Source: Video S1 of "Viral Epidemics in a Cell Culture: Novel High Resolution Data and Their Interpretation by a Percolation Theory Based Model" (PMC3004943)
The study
The authors expose confluent monolayers of mouse astrocytes (secondary cultures from newborn mouse brain) to a modified pseudorabies herpesvirus, Ba-DupGreen (BDG). They follow infection over large areas by imaging and compare it with a mathematical model.

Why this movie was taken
It is the low-dose recording of a set of three virus titers. Cells were incubated for 1 h with 2.5×10^4 PFU/ml virus (about 0.017 PFU per cell), then washed at least three times. The virus carries a GFP gene under a cytomegalovirus immediate early promoter, so GFP (bright on grey) reports infected cells from an early stage. The frame is a 3×3 mosaic of adjoining fields of one culture, stitched by stage position; the straight edges are field borders. Images were taken every 10–20 min with a 10x or 20x objective (which one is not stated). The red clock, apparently hours:minutes, runs from 00:00 to 37:28; its zero relative to virus exposure is not stated. No scale bar.

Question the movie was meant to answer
Where and when does GFP appear in the monolayer, and how does its distribution change over time?

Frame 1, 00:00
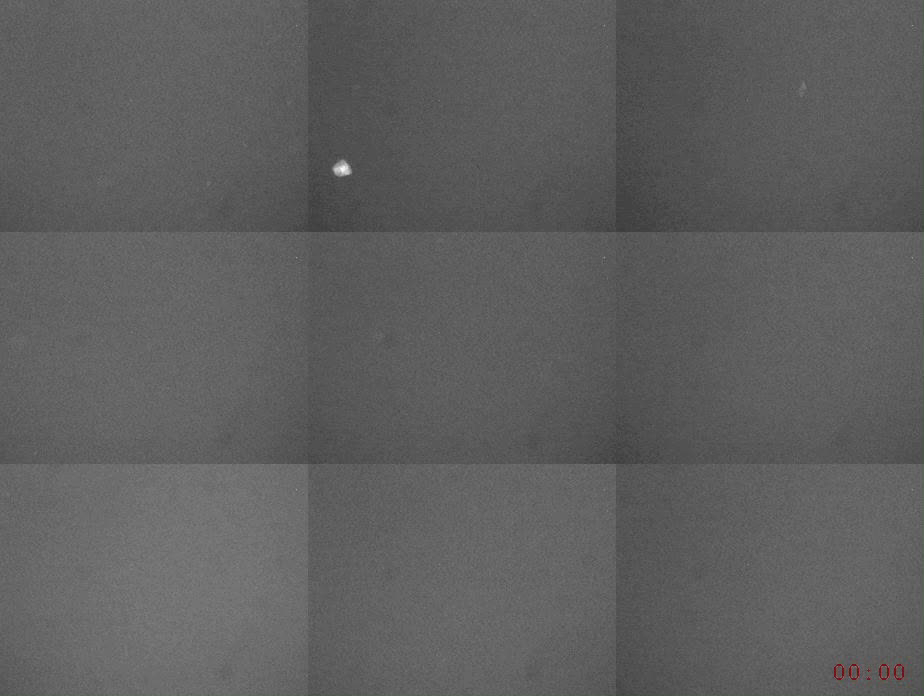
The culture is a confluent sheet of mouse astrocytes, most of them invisible here because only GFP gives clear contrast. From other work, pseudorabies virus binds surface glycans and entry receptors, fuses with the cell, and its capsid rides microtubules to a nuclear pore and releases its DNA into the nucleus. In BDG, the cytomegalovirus immediate early promoter can then drive GFP without waiting for viral DNA replication, so GFP should report infection before the cell releases progeny, which takes hours longer.

At about 0.017 PFU per cell, roughly one astrocyte in 60 would be infected at first if every infectious unit succeeded. Washing removes most free virus, so later infections should depend largely on progeny from these founders. The experiment asks whether new GFP-positive cells arise beside earlier ones, as local spread predicts, or scattered across the sheet.

At present almost no cell clearly reports infection. One compact, strongly fluorescent body and one much fainter, elongated one stand out in the upper fields. Three more patches, in the upper-left, middle-left and central fields, sit barely above background and may be founders just starting to make GFP. The strong body could be an early infected cell or an autofluorescent dying cell; one frame cannot decide. Dark astrocytes are not necessarily uninfected: many may carry viral genomes whose GFP is still below detection.

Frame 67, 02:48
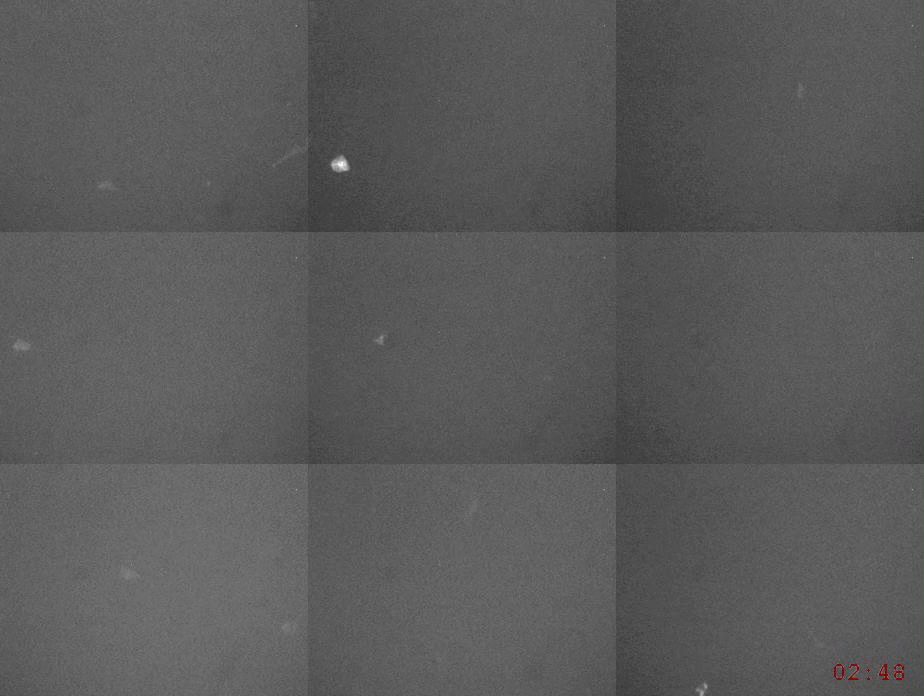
Founder infections are now reporting. About eight or nine astrocytes, scattered across most of the sheet, have become faintly GFP-positive, some compact and others elongated. They brighten gradually over more than two hours, as expected if the immediate early promoter is active and GFP is being made and matured faster than it is lost. The middle-left, central and upper-left ones grow out of the barely detectable patches of the first image.

Most of these cells are far apart, with no cluster around the brightest body, which suggests independent infections by the inoculum rather than spread from one source. Their staggered onset probably reflects differences in entry, nuclear delivery or the number of genomes per cell. Progeny from an earlier infection cannot be excluded, since the clock's zero is unknown.

The brightest body stays strong and moves only slightly. The faint elongated one in the upper-right field does not brighten, which weakens the case that it is a newly infected cell.

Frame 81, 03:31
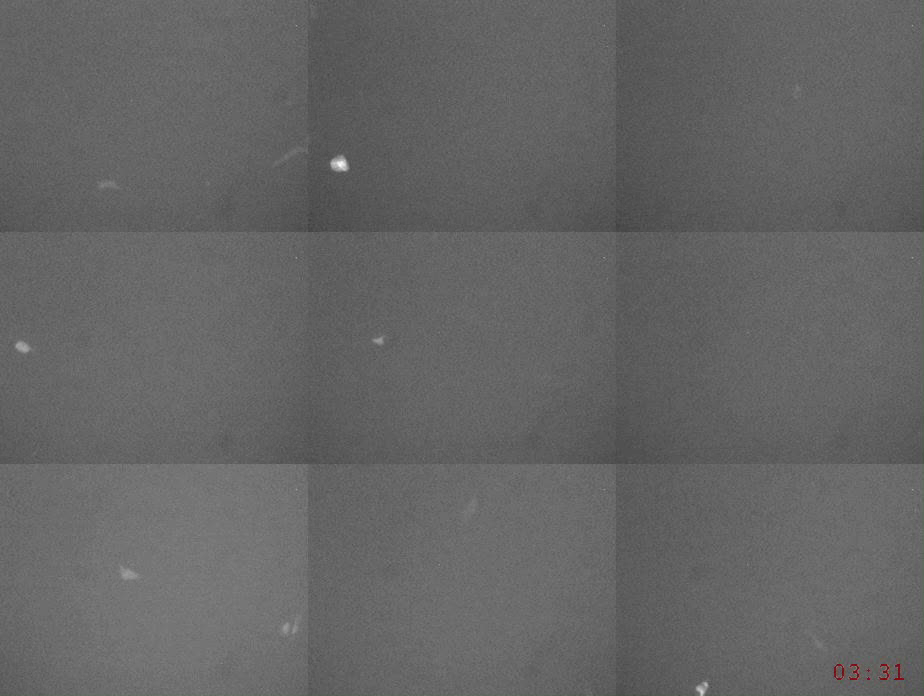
The founder astrocytes keep accumulating GFP, but infection has not visibly spread to new sites. The gain is uneven. The cells in the middle-left and lower-left fields brighten clearly over these 43 minutes, while several elongated ones stay faint, so viral gene expression probably differs between founders, through genome number or time of nuclear entry. Cell thickness may add to this, since GFP spread through a thin, flat astrocyte gives less signal per area.

The middle-left cell also becomes a more compact oval. That may be early rounding as infection disturbs its cytoskeleton and adhesion, but ordinary shape change would look similar.

Near the inner edge of the lower-left field, a faint patch resolves into two adjacent bright bodies. Because both emerge from the same weak signal, they are more likely neighbours infected at about the same time, a recently divided cell or two GFP-filled nuclei than a completed cell-to-cell transfer.

The upper-right faint body still does not brighten; the broad rise around it is background, not infection.

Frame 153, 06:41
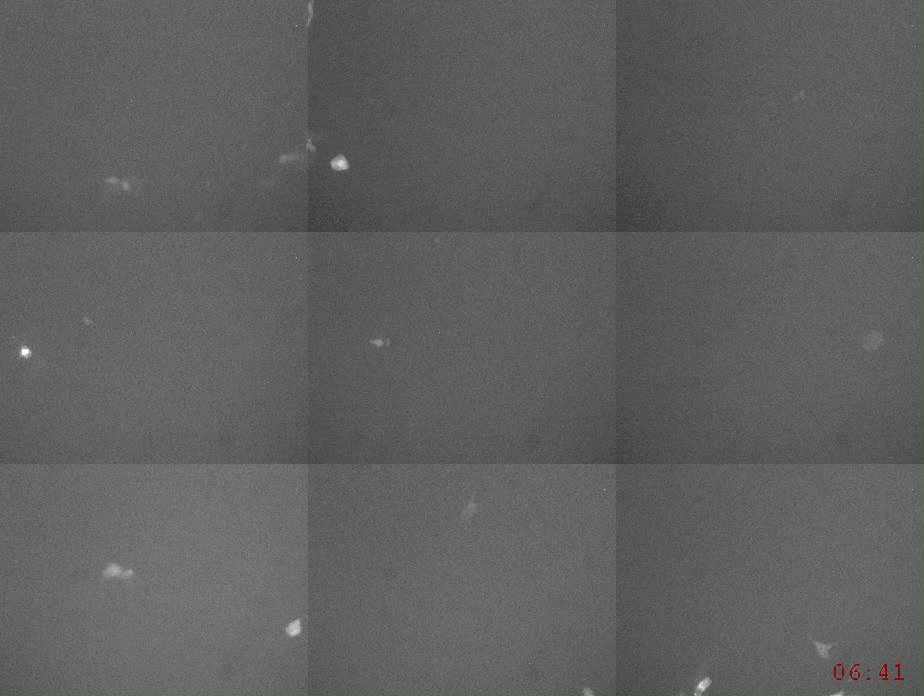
Founder astrocytes are moving from reporter expression into visible shape change, while additional cells begin to report. The middle-left founder gains GFP until about 05:00, turns irregular, then contracts into a small, intense body by 06:41 while its summed signal stays nearly level. This fits infection-related rounding, probably from cytoskeletal collapse and lost adhesion: the late brightness comes from GFP being concentrated, not made faster.

The two bodies near the inner edge of the lower-left field join through a curved form into one compact body. That weakens my reading of separate neighbours and favours one cell changing shape, although virus-induced fusion is possible. The other lower-left founder abruptly spreads and dims at 04:55, and beside it a lobe rounds into a small, bright sphere that has merged back into the cell's outline by 06:41. The lobe could be a large bleb, part of a cell that divided, or a second infected cell.

New GFP appears both far from earlier positives, as in a broad, flat astrocyte in the middle-right field and a thin one at the top edge, and nearer them, beside the middle-left founder and the elongated upper-left cell. The distant cells are probably slow-reporting founders. The nearer ones could be first local spread, but there are too few to distinguish this from chance or delayed expression.

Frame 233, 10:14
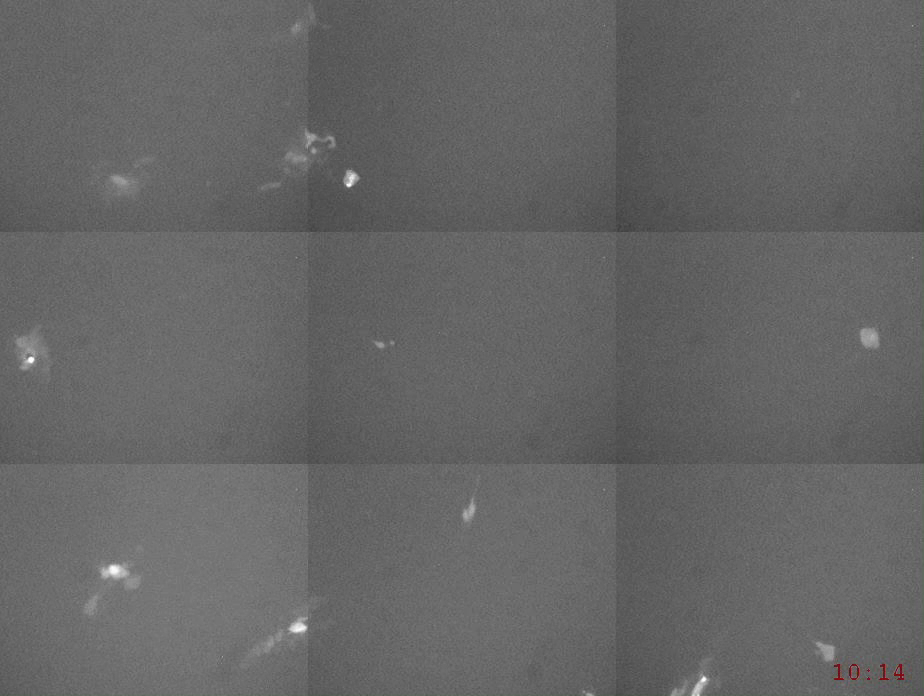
Infection is now spreading locally: dim GFP-positive astrocytes appear beside several established founders, while no clear new focus arises in the empty sheet. From about 07:30, a broad, flat signal develops around the rounded middle-left founder, and faint neighbours emerge beside both lower-left founders, the bottom-edge cell and the upper-left cells. Probably the founders have made progeny that enter adjacent astrocytes by direct contact or short-range release. Transfer must precede visible GFP, so it probably began before this interval. GFP is too large to pass through gap junctions, but membrane fusion could share it, and some of the halo may be founder cytoplasm.

Spread is uneven. The broad middle-right astrocyte brightens about twofold at much the same size without visible infected neighbours, consistent with a later founder, and the central cell also remains alone. At the top edge, the founder's thin, bright body is lost between 09:10 and 09:53, and a broader, dim cell is left in its place, probably a neighbour infected earlier or the founder itself respread.

The small positive beside the middle-left founder elongates, rounds and disappears by 08:49, probably by detachment or death, so it was weak evidence for the first local spread.

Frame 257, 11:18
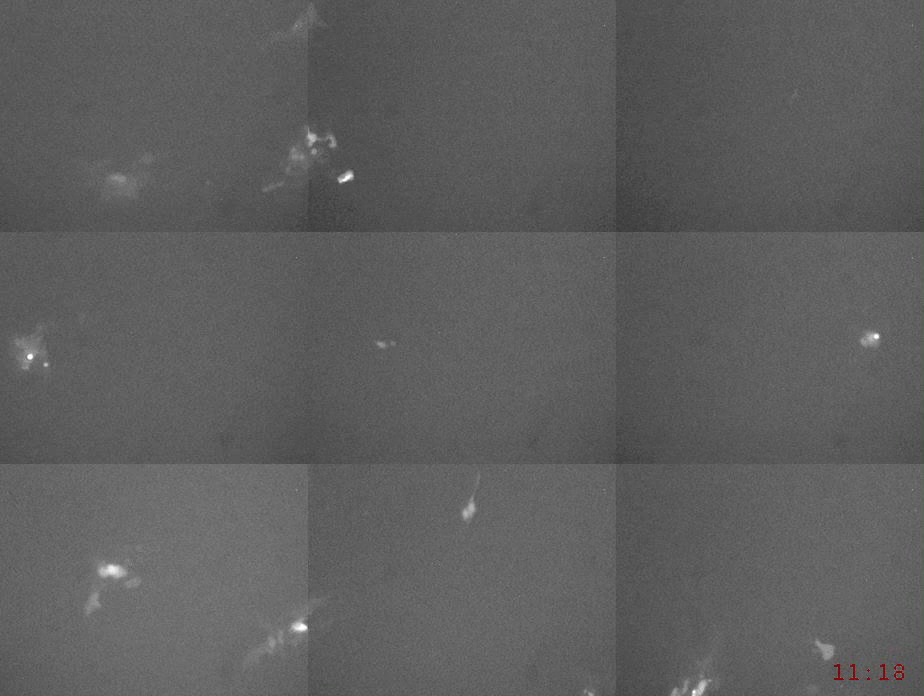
Late infection now collapses the middle-right founder while the established foci change only modestly. Its broad, fairly uniform cell body persists through 10:35, but by 10:57 it holds a small, intense spot, which lies at one edge of dimmer material by 11:18. Such an abrupt change fits rounding or blebbing that concentrates existing GFP better than a burst of new synthesis. The dim remainder occupies the founder's former footprint, so it is probably its own cytoplasm, not an infected neighbour. That adds caution to reading the middle-left halo as spread, although that halo is larger and developed over hours.

At the middle-left focus, a second small, bright body appears at the halo's margin by 10:35 and persists. It could be a shed fragment or a small rounded cell.

In the lower-left field, the faint trail beside the inner-edge founder resolves into several bodies, strengthening the case for multiple infected neighbours. No clear distant focus appears, so growth remains local.

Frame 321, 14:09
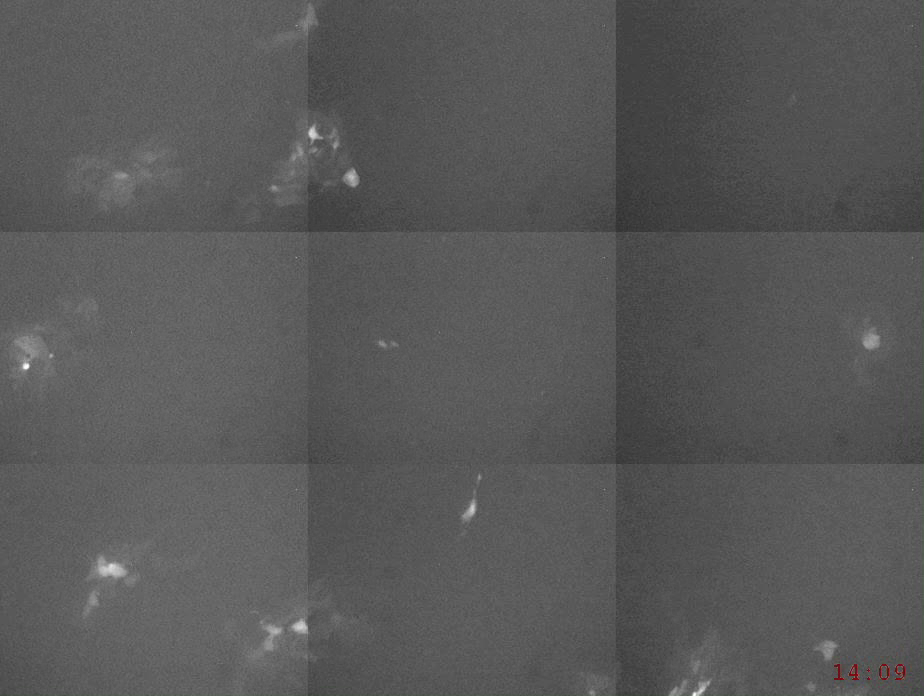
Infection is now visibly passing into a ring of neighbours around several foci. From about 12:00, the upper-left founder is surrounded by broad, dim patches, probably flat astrocytes early in GFP accumulation. A separate faint patch also strengthens beyond the middle-left halo. Its distance from the founder makes spilled founder cytoplasm less likely, so infection of nearby cells is the better reading there. Dim signal likewise extends from the lower-left inner-edge focus into the adjoining field by 13:05.

The middle-right founder loses its intense spot by 12:44, perhaps by shedding or reabsorbing a bleb, and its remaining body becomes more compact. Faint signal then grows around it, so this late founder may now be infecting neighbours too. The central cell still has none, so founders differ in transmission or timing.

The very bright body beside the upper cluster, already narrowed to a rod by 11:18, turns in place and abruptly regains its former broad outline by 13:26. That looks like a flat body tipping onto its edge and back, not a cell changing shape. It has been strong since the first image without any build-up, so it is more likely a loose, autofluorescent dead cell than an infected one.

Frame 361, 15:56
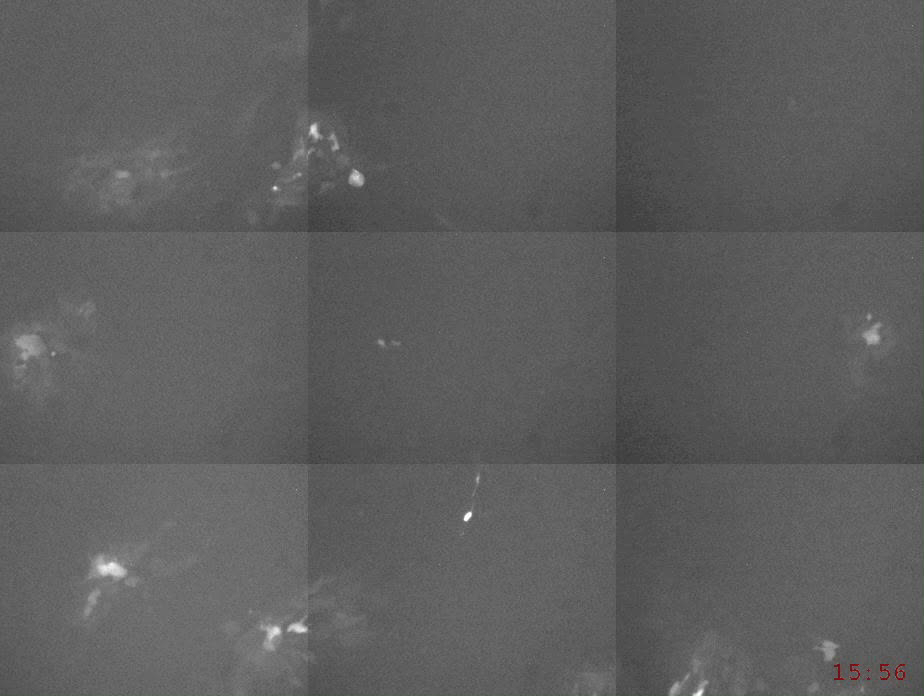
Infection is now killing or dislodging some early-infected astrocytes while their foci keep growing. The rounded middle-left founder dims from about 14:51 and is no longer distinct by 15:56. Gradual loss fits GFP leaking through a failing membrane better than sudden detachment, though drifting out of focus is possible. The broad halo outlasts it and brightens by roughly a third between 14:30 and 15:56, favouring infected neighbours still making GFP over spilled founder cytoplasm. The top-edge positive cell, still extended at 14:30, shrinks to a spot by 14:51 and is gone by 15:13, probably rounding and then detaching or lysing.

The isolated elongated cell in the lower-middle field draws its body into a small, intense oval, leaving a thin, beaded process, as expected when a cell retracts but stays anchored. The middle-right founder also becomes irregular.

Faint flat or strand-like signal extends farther from both lower-left foci, consistent with newly reporting neighbours or their processes. From about 15:35, a faint, slender astrocyte also begins to report well beyond the rim of the upper cluster, with dark sheet between them. It is the first sign that infection may reach past immediate neighbours, although a slow-reporting founder would look the same. The central cell still shows no spread, so a visible infection does not quickly ignite a focus everywhere.

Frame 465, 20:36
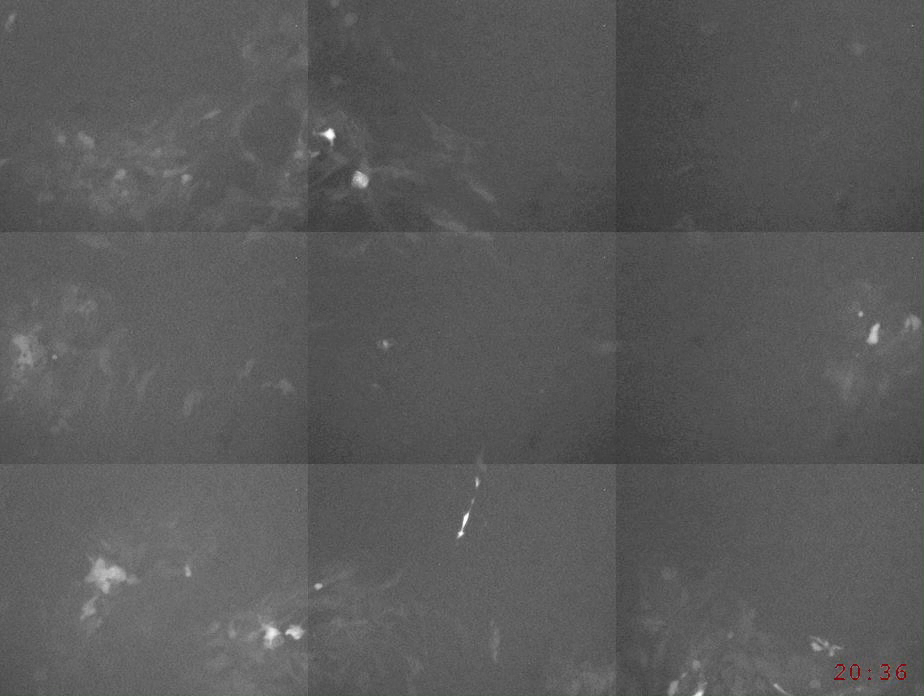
Infection is now advancing beyond the first rings of neighbours, and not as one continuous front. From about 17:00, and more clearly from 18:05, separate astrocytes begin to report in the formerly dark sheet beside the middle-left focus, with GFP-negative cells between them. The slender outlying cell beyond the upper cluster also strengthens, and a second joins it by 18:27. They brighten slowly in place, so these are newly reporting cells rather than migrating ones. Released progeny carried a short way through the medium probably seeded them. Long, thin processes or delayed reporting could also leave gaps; in other cells the viral kinase US3 breaks down actin stress fibres and drives tunnelling nanotubes (PMC7694389). The lone elongated cell in the lower-middle field and faint positives in the upper-right field suggest some longer jumps.

Around the upper cluster, dim astrocytes extend outward and nearly bridge to the upper-left focus, while several bright cells at its centre fade or disappear, consistent with an ageing, cytopathic core. The middle-left core contains small, round dark gaps, perhaps vacuoles or lost cells.

The central cell and the beaded lower-middle cell still lack a clear halo, though the latter's compact body draws out again from about 18:05, so productive transmission remains very uneven.

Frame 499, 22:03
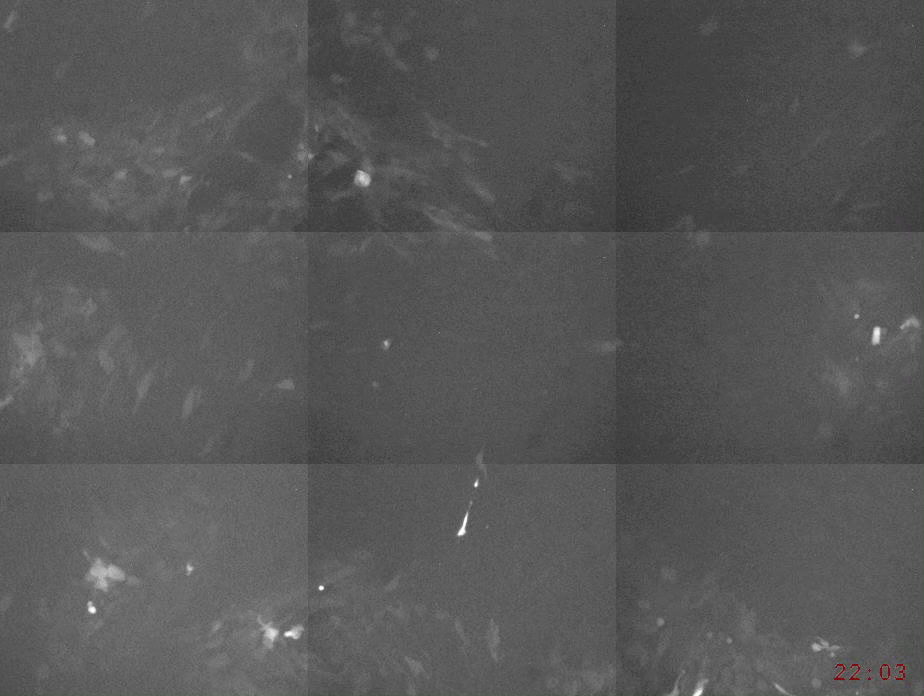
Infection is ending the life of another early-infected astrocyte while newer infections mature around it. In the upper cluster, an angular, strongly GFP-positive cell pulls in its processes to an oval by 20:58, becomes a smooth sphere by 21:19 and is gone by 21:41. Shape collapse followed by abrupt loss, with no clear dimming as it rounds, fits weakened adhesion and detachment better than the slow leakage suggested for the middle-left founder, although rapid lysis between images is possible. Dimmer GFP-positive cells a short way from it stay in place, so death is not synchronous even within one focus. The very bright body nearby also stays, but it is probably not an infected cell and says nothing about this.

Below the large lower-left focus, a loose extension condenses into a small, intense body by 22:03, probably another rounding cell.

Meanwhile, the elongated astrocytes around the upper cluster brighten, and more become detectable toward the top edge and in the lower-middle field, as expected if earlier-transferred genomes are now expressing GFP. The central cell has only one faint, separate body nearby, which does not brighten, so it still shows no clear spread.

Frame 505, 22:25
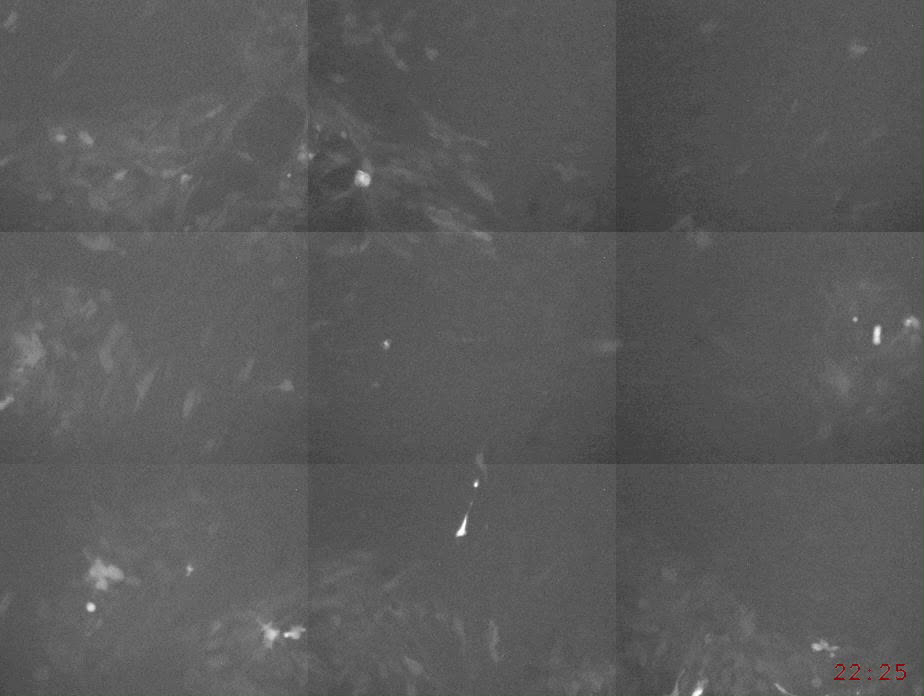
Infection is rounding up another astrocyte while the spread of GFP scarcely advances. Below the large lower-left focus, the condensed body that was still lobed at 22:03 becomes a smooth sphere by 22:25, supporting the rounding suggested earlier. Loss of adhesions and a collapsing cytoskeleton would let cortical tension pull the cell into this shape. The upper-cluster cell passed through the same stage just before it vanished, so this one may be close to detaching, but it is still in place.

In the neighbouring lower-middle field, a tiny, intense round body present at 22:03 is gone. It was probably a loose rounded cell or fragment that drifted away, so its loss need not mean a death at that site.

The outlying triangular astrocyte beyond the middle-left focus still sends a thin process back toward the focus, as it has on and off for some two hours. It is therefore more likely a standing process of a spread cell than a sign of sudden contraction. The elongated cells between them hold position and brightness, as expected when reporting takes hours. The central cell still has no halo.

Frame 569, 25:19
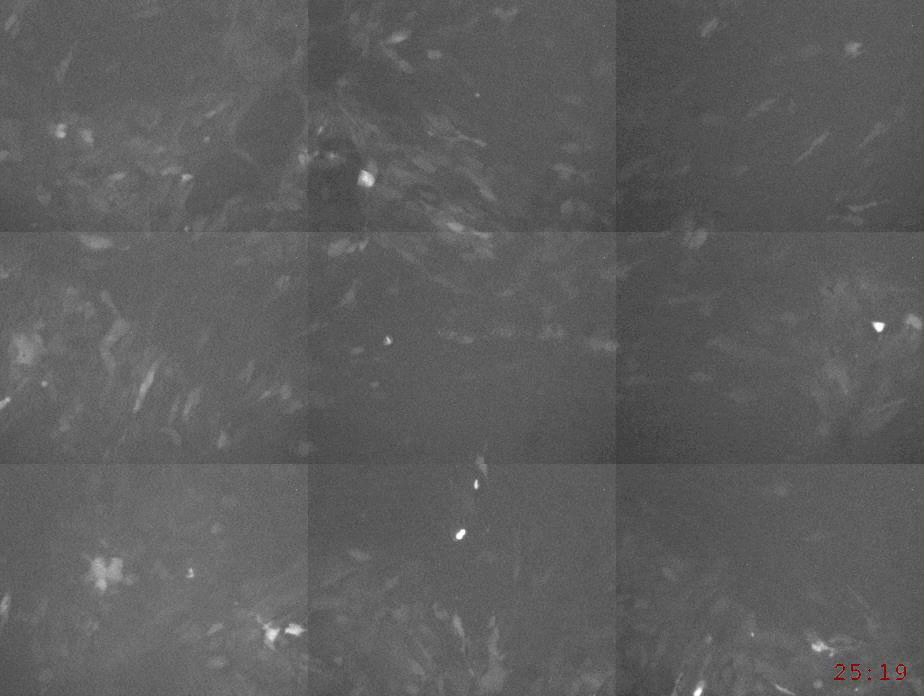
Infection is now appearing over much of the formerly dark sheet, as a second, scattered generation of reporting astrocytes. Elongated cells gradually brighten in the upper-right field, across the upper and middle parts of the central field, and between there and the middle-right focus. Most lie among GFP-negative cells and far from any bright core. This favours progeny carried through the medium, on top of contact spread, because direct transfer alone should leave fewer gaps; hidden, slowly reporting intermediates remain possible. Beyond the middle-left focus, the elongated cells also brighten in place. Faint positives now lie near the central cell, but they could belong to this wider wave rather than be its own progeny.

Older infections keep collapsing. The sphere below the large lower-left focus is gone by 22:47, supporting the predicted detachment, though lysis could look alike. The beaded lower-middle cell loses its connecting process between 23:09 and 23:52, leaving a compact body and a separate bead, and the middle-right founder's bright remnant contracts to a small triangle.

